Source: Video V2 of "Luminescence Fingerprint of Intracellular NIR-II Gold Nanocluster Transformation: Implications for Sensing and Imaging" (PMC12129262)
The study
The authors study gold nanoclusters about 1.5 nm across, coated with two ligands (MHA and HDT), that emit in the second near-infrared window (NIR-II, roughly 1000-1450 nm). They measure their light emission in water, in cultured cells and in living mice.

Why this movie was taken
It belongs to the mouse imaging, covering the early period (under 5 min) after injection into the tail vein. It is one of two videos at different magnifications; this one probably used a 50 mm lens. Single grey-scale panel; brighter means more NIR-II signal. The injection-study methods give anaesthetised mice, 200 µL at 2 mg/mL, 808 nm excitation, 500 ms exposure and recording during and after injection, but the main text describes CD1 mice, 100 µL at 4 mg/mL and 690 nm excitation; which applies is unsure. The body region, frame interval and scale are not given.

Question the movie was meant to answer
Where does the nanocluster signal appear in the mouse after injection, and how does it change over time?

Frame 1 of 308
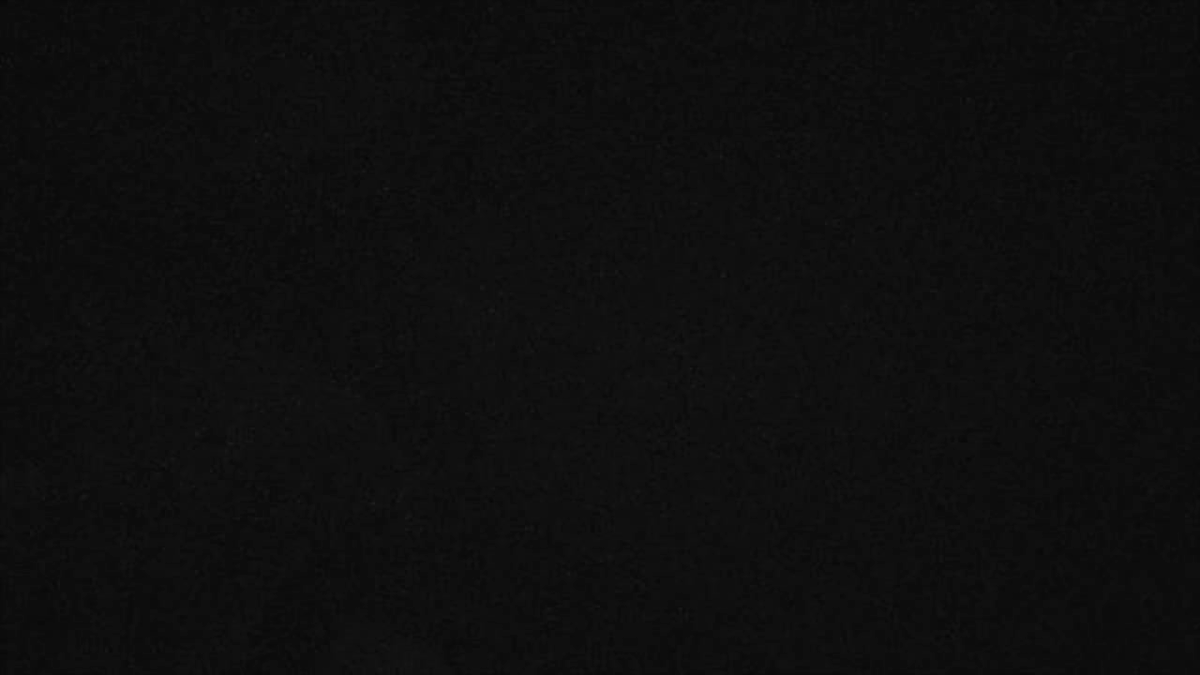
The system is the circulation of an anaesthetised mouse, viewed through intact skin, and the experiment is about to probe how it distributes a bolus of gold nanoclusters. Blood from the tail vein normally drains through the caudal vena cava to the right heart, passes through the lungs, then leaves the left heart through the aorta to every organ, completing a circuit within seconds. The clusters emit in NIR-II, where tissue scatters light less and autofluoresces weakly, so signal should report labelled blood first and organ retention later. In other studies, gold cores this small can pass the kidney's glomerular filter, whereas particles that bind plasma proteins or aggregate tend to be captured by liver macrophages and sinusoidal endothelium. Which route the MHA/HDT coating favours is open here.

At this moment the tissue holds little or no detectable nanocluster: the recorded frame is almost black, and elevenfold brightening brings up only a faint, diffuse glow with a few vaguely brighter patches, and no vessel or organ can be made out. The mouse is probably in its baseline state, before injection or before the bolus arrives. The residual glow is probably weak autofluorescence or leaked excitation light, though a trace of early label cannot be excluded. The body region cannot yet be identified.

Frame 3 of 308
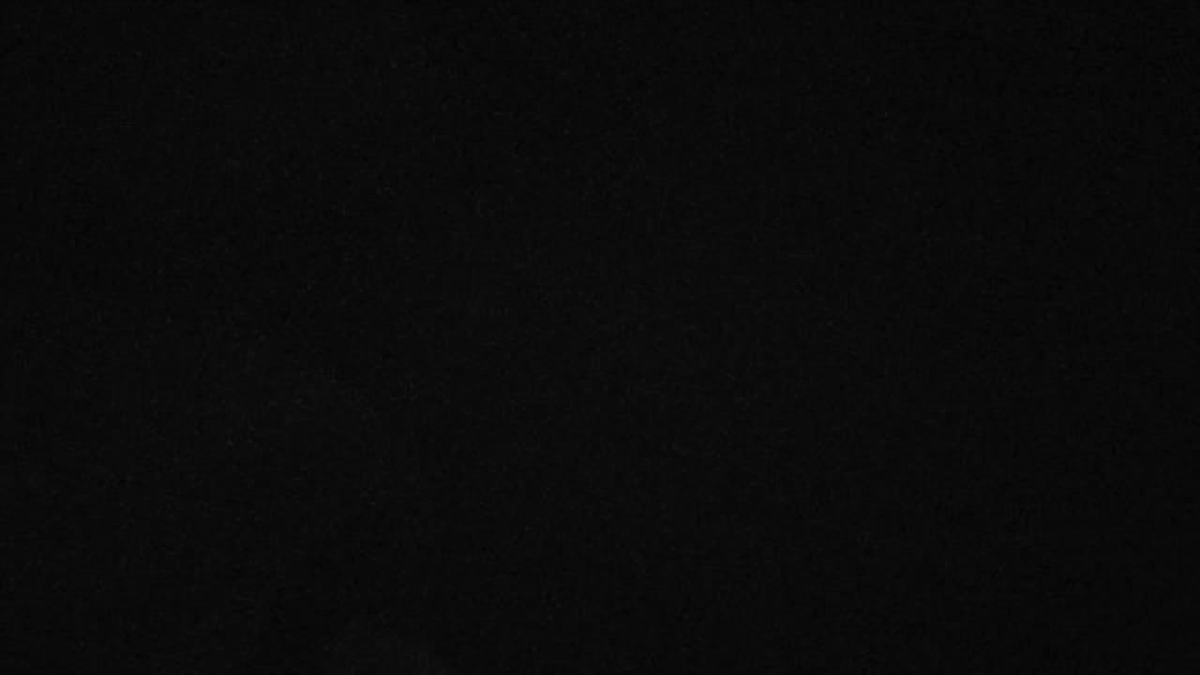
The mouse still shows no detectable arrival of nanoclusters: no vessel has filled and no organ has emerged from the background. The faint glow drops slightly in a single step across the whole field, dark margins included, so this is more likely a change in camera offset, display scaling or video encoding than clearance of label, which would fade vessels and organs at different rates.

The few weakly brighter patches keep their positions through this drop, which suggests they belong to fixed features of the body or its surface rather than to a moving bolus. They are probably areas where autofluorescence or leaked excitation light is stronger, although a little label already lodged in tissue would look the same. The circulation therefore still appears to be at baseline, and these patches are the reference against which any real inflow should be judged.

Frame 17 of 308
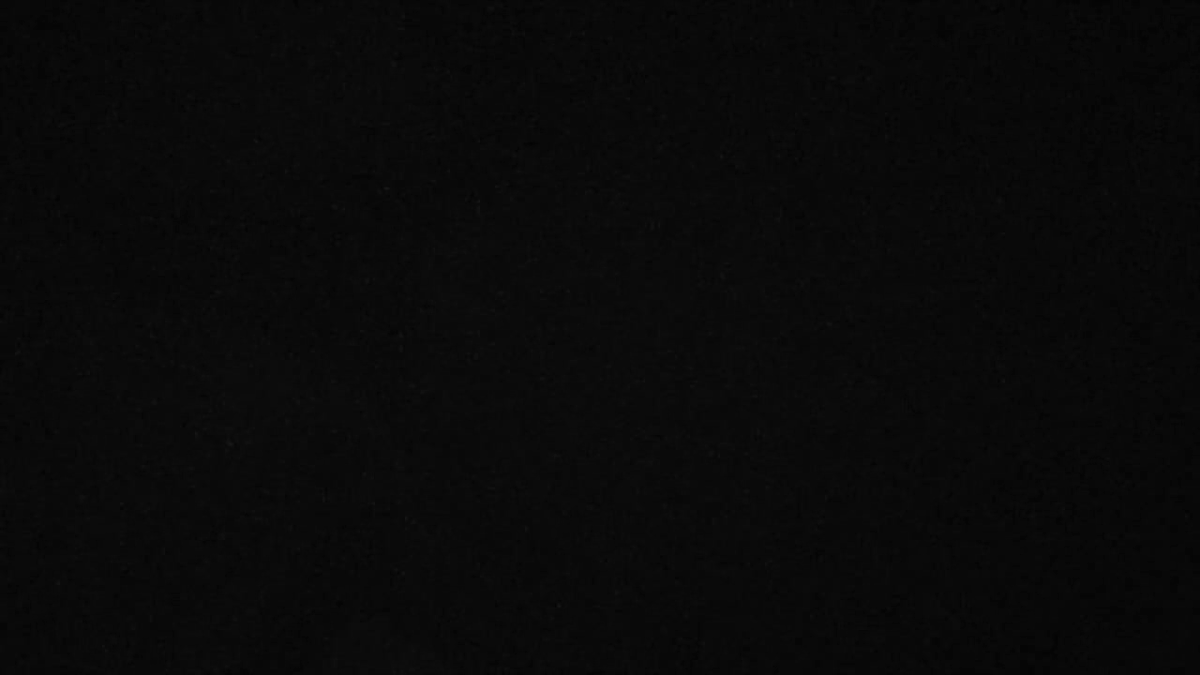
The mouse stays at baseline: over these 14 frames no vessel fills, no organ emerges, and the slight changes in the faint glow are no larger than the flicker between neighbouring frames. The curved patch, the small rounded patch at the edge of the view and the broad weak glow between them all hold their place and relative brightness. That stability supports the earlier reading that they come from fixed anatomy or skin, through autofluorescence or leaked excitation light, rather than from blood carrying nanoclusters.

In mice, blood completes a circuit within several seconds. Two of these frames merely repeat the one before, so if each distinct frame is a separate 500 ms exposure, this stretch lasts at least about 6 s, long enough for an injected bolus to have crossed most well-perfused regions. The injection has therefore probably not begun, although the frame interval is unknown and a first pass too dilute or too deep to detect remains possible.

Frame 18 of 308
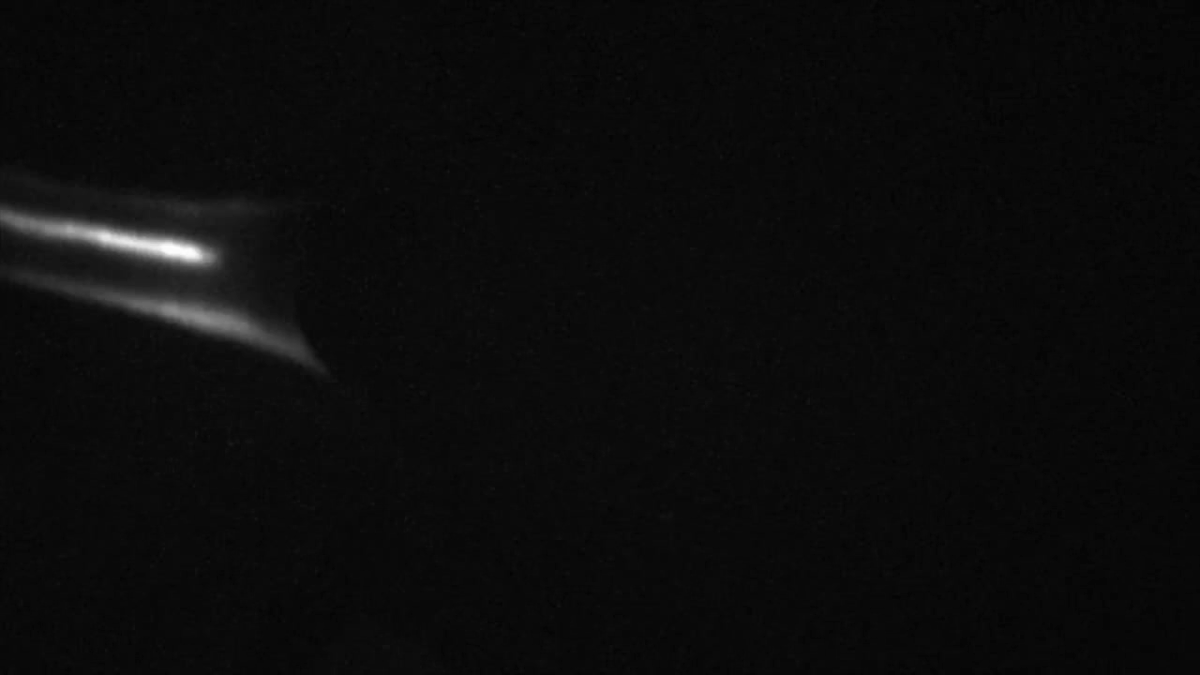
The nanocluster bolus has probably entered the tail's veins and is being carried toward the body. Within one frame, an intense narrow streak, a dimmer parallel one and a very faint third appear in previously dark tissue. Their near-parallel course, and the way the dimmer outer streak flares at its end, suggest a tail widening into the rump, which would give the view its first anatomical landmark. The brightest streak is probably the injected vein, full of barely diluted label. The others could be veins filled through cross-connections, or the tail's edges lit by scattered emission.

The rest of the view stays dark, so label has not detectably reached the trunk. The bright streak stops abruptly, either because this is the bolus front or because the vein dives beneath thicker tissue or fur; a front should advance next. An injection line lying on the tail is less likely but not excluded. The sudden onset supports the baseline reading of earlier frames.

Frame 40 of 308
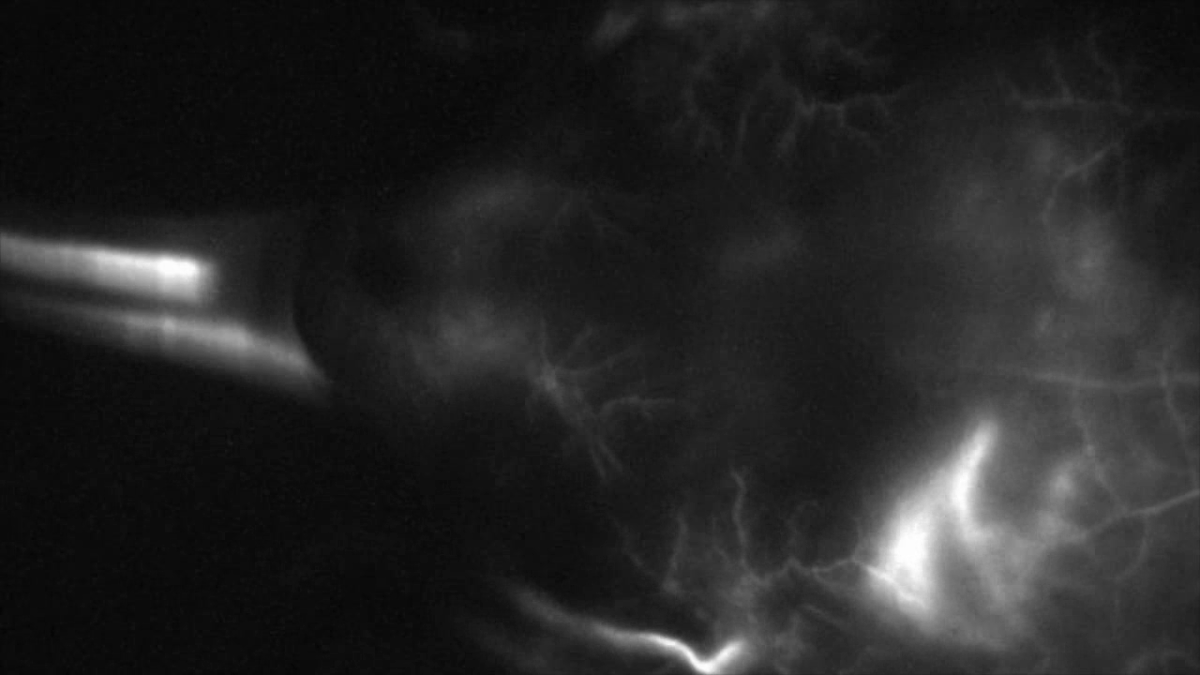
The nanocluster bolus leaves the tail and, within 22 frames, spreads through the blood of the rump and trunk. The tail streak still ends at the same place after the body fills, so that end was not the bolus front; the vein probably dives or is covered there. Two patches just ahead of the tail base fill first, probably draining veins or their tributaries. Label then appears farther forward, in a branched, deep-looking structure on one flank, without visibly filling the tissue between. This fits transit through deep veins, heart and lungs, then arterial delivery. The structure could be gut, spleen or kidney vasculature.

Diffuse trunk glow follows, then sharp branching vessels, probably in skin, and a bright vessel at the body's edge. Their later filling suggests slower perfusion, though whether they are arteries or veins is unclear. The flank structure keeps brightening, which could mean a large blood volume or early retention. The tail streaks stay strong, suggesting continued injection or slow drainage; their final broadening and shift are probably tail movement.

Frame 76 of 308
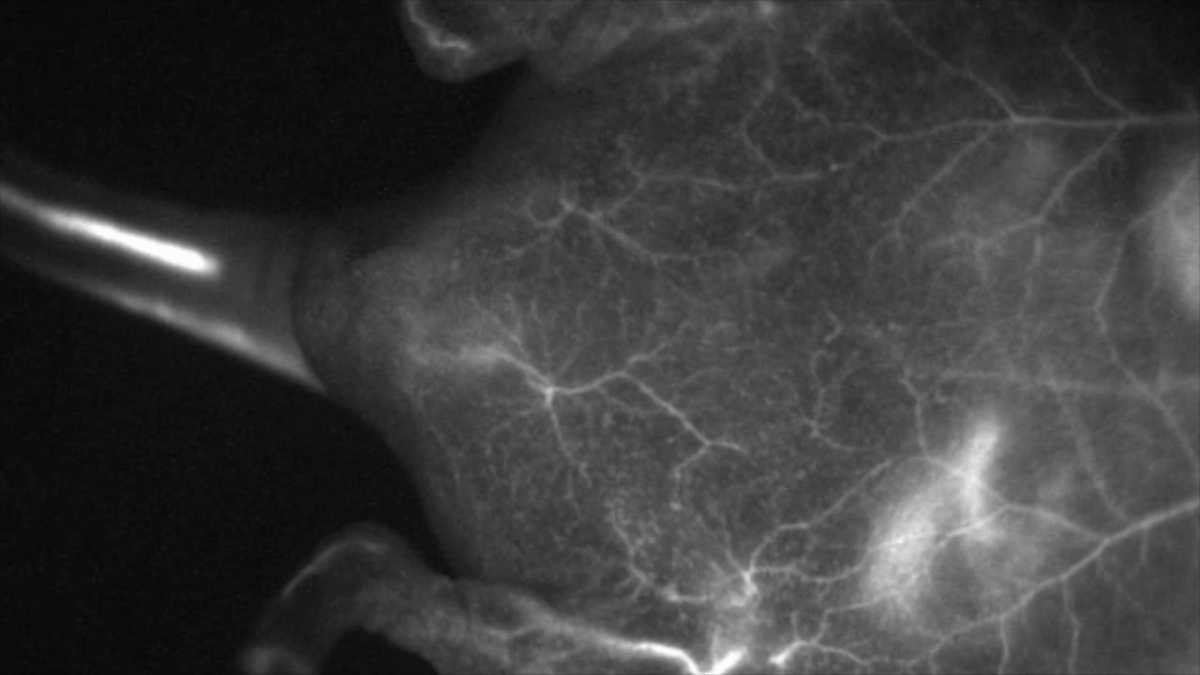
Labelled blood now passes through the skin in sequence, probably from arteries to capillaries to veins. The fine trees seen at the last note spread at first, then lose contrast as a speckled blush fills the skin between them, consistent with capillary beds loading. Only later do longer, smoother vessels sharpen, some joining forward-running trunks, as expected of collecting veins. This order suggests the earlier trees were mainly arteries.

The blush also reveals both hindlimbs, and the bright edge vessel proves to run along one of them. The tail streak narrows again, supporting movement as the cause of its broadening, yet stays intense, so label still lingers or enters there.

The flank structure fades while skin vessels brighten, which favours a passing first bolus over the early retention suggested before, although the brighter overlying skin also lowers its contrast. A rounded patch at the forward edge appears partway through and persists; it is probably a well-perfused organ such as liver, spleen or kidney.

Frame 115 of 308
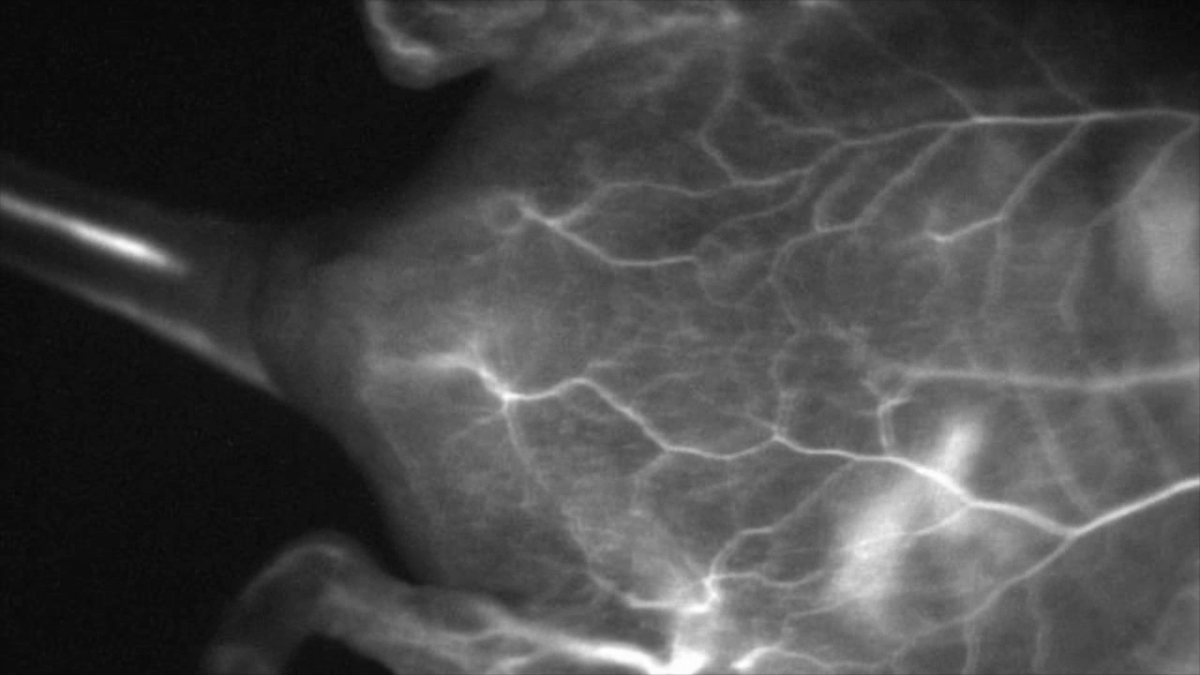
The skin has moved into a predominantly venous phase: nanoclusters that loaded the capillary beds are probably now draining into collecting veins. The speckled blush loses contrast gradually while the longer vessels become brighter and continuous. The path from near the tail base first links to the forward flank trunk, then strengthens along its whole length, as merging tributaries should. Around its rump node, fine radiating branches sharpen together with the path while the speckle fades, so they are probably its tributaries. Their layout differs from the fine tree that filled this skin first, so the arterial reading belongs to that earlier tree and not to these spokes. Blur from late movement then softens branches and speckle alike.

A soft-edged lengthwise vessel near the midline also strengthens, probably a deeper trunk. The flank structure keeps about the same brightness while the skin around it brightens, so its lower prominence is not evidence of washout. The rounded forward organ stays bright.

Late on, the body slides tailward, possibly from handling, and both tail streaks dim as it does. The streaks already weakened toward the edge of the view while the mouse lay still, so they are probably leaving the well-lit field, and their dimming does not show that label input is waning.

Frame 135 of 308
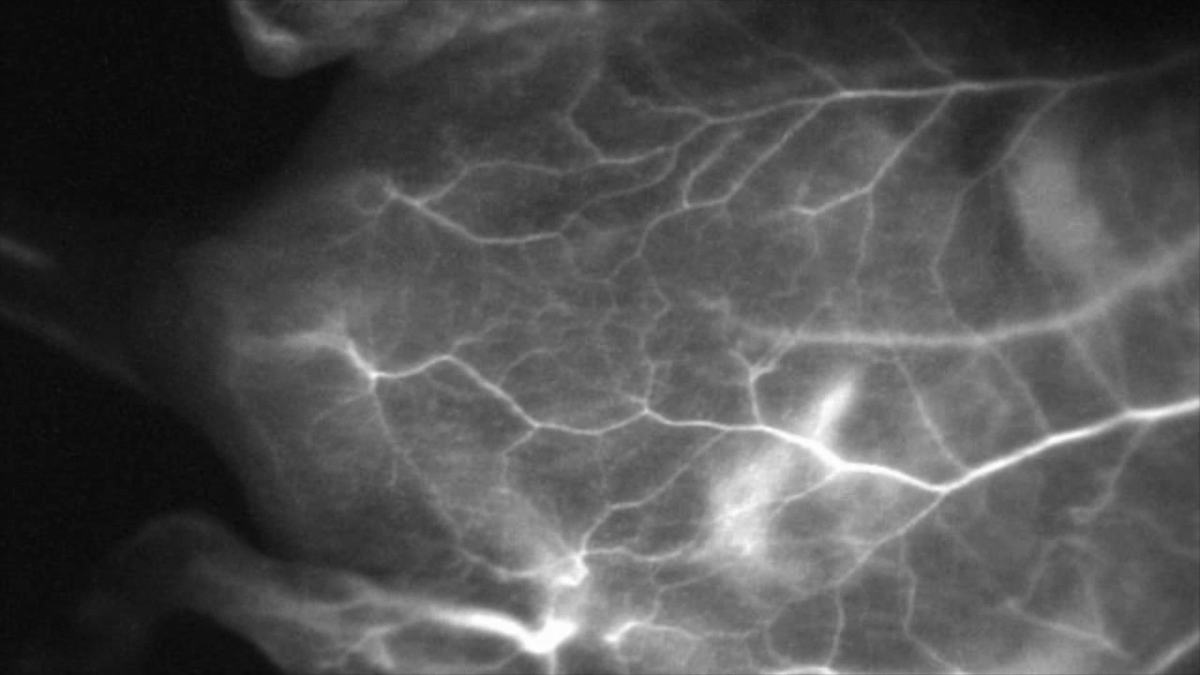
Blood in the trunk has probably approached a mixed state: the nanoclusters stay in the same venous paths, with no new wave of filling and no loss of the capillary blush. The body keeps sliding tailward, so the newly visible vessels farther forward, including the curving continuation of the soft-edged trunk and a flank network, are mostly anatomy entering view. The soft-edged trunk and the skin beside it brighten by the same proportion, which suggests that they have moved into stronger light rather than filled further. Thin links between the midline and flank trunks look crisper, but blur and brief doubling suggest breathing or handling, so this need not mean more filling.

The tail streaks fade almost to nothing, and the tail base and the nearby hindlimb darken with them as they move outward. That shared loss supports the view that this end of the mouse has left the well-lit field, although real tail drainage may contribute.

The flank structure holds its brightness against the skin rather than losing prominence further. This favours a persistent blood pool or some retention over simple first-pass transit. The forward organ, now more fully seen, also stays labelled.

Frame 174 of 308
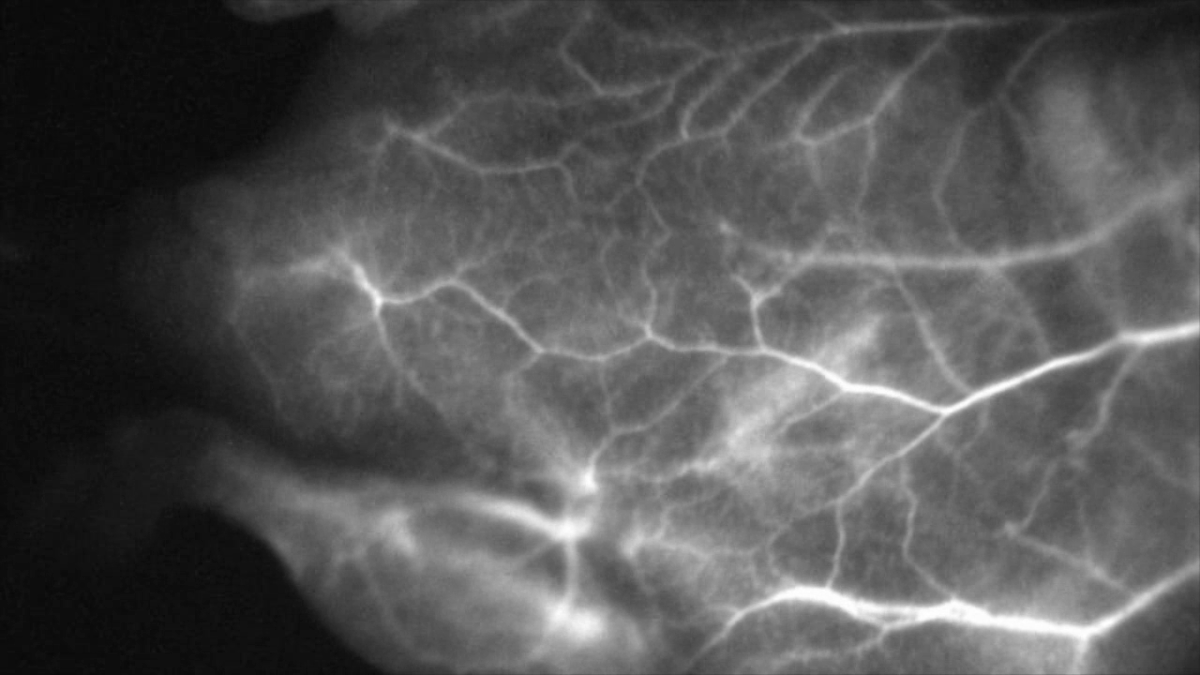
Nanocluster-labelled blood is probably mixing further, so the early, high-contrast deep compartment is fading while the superficial vessels stay labelled. The branched flank structure dims gradually, and its narrow limb tilts and softens into the surrounding tissue, yet the skin beside it keeps its brightness and the vein crossing directly over it stays sharp. Local loss of excitation or focus is therefore unlikely to explain the change. This reverses the last note's lean toward retention and again favours blood passing through, although the change of shape also suits gut moving or sinking deeper below the skin. The rounded forward organ fades mainly on its tailward side while its forward side nearly holds, which points to a shift in shape or position as much as to washout. At this stage neither site shows progressive accumulation.

The skin's venous paths keep their layout, suggesting sustained circulation of label. The body slides sideways, quickly at first and then slowly, so the thick lateral trunk and wider view of the hindlimb are newly exposed anatomy, not new filling. The hindlimb's bright vascular node becomes less intense, perhaps as concentrated label washes through, but its changed position makes that uncertain.

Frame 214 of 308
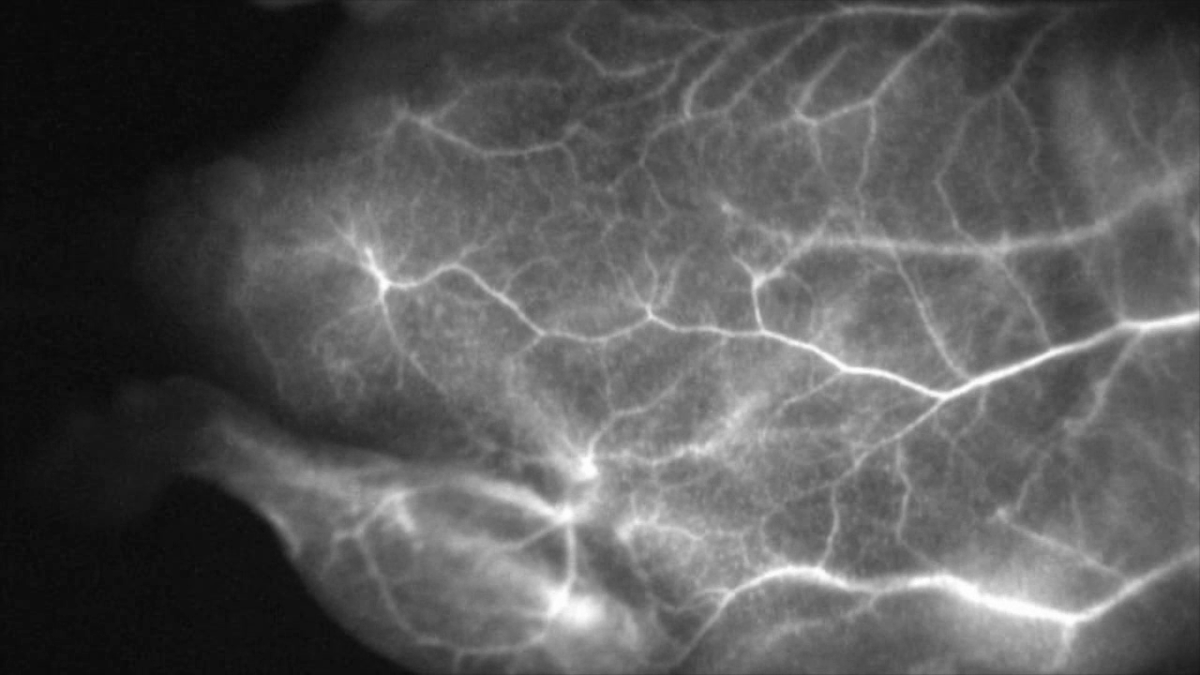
The deep flank structure keeps losing signal while the skin between the vessels slowly gains it. The structure's oblique band fades progressively to a faint trace, yet the vein crossing it remains sharp and the skin around it brightens, strengthening the case for passing blood, or displaced gut, over retention. The rounded forward organ also softens further, so neither deep site shows net accumulation.

The skin blush rises by about a tenth, and most of the thinner veins crossing it gain less, so they begin to stand out less. Label is probably still entering slowly perfused capillaries or starting to leave the vessels, though lighting could add to the rise. Fine skin speckle and the spokes around the rump and midline nodes become clear again without a new filling wave, so blur probably hid them before. The hindlimb's branching loop also sharpens, probably for the same reason.

In the lateral trunk, the paired strands become harder to separate and a short stretch between two bright segments dims, while a diffuse glow strengthens beside it. This is probably flank movement or shifting deep tissue, though local tissue uptake cannot be excluded.

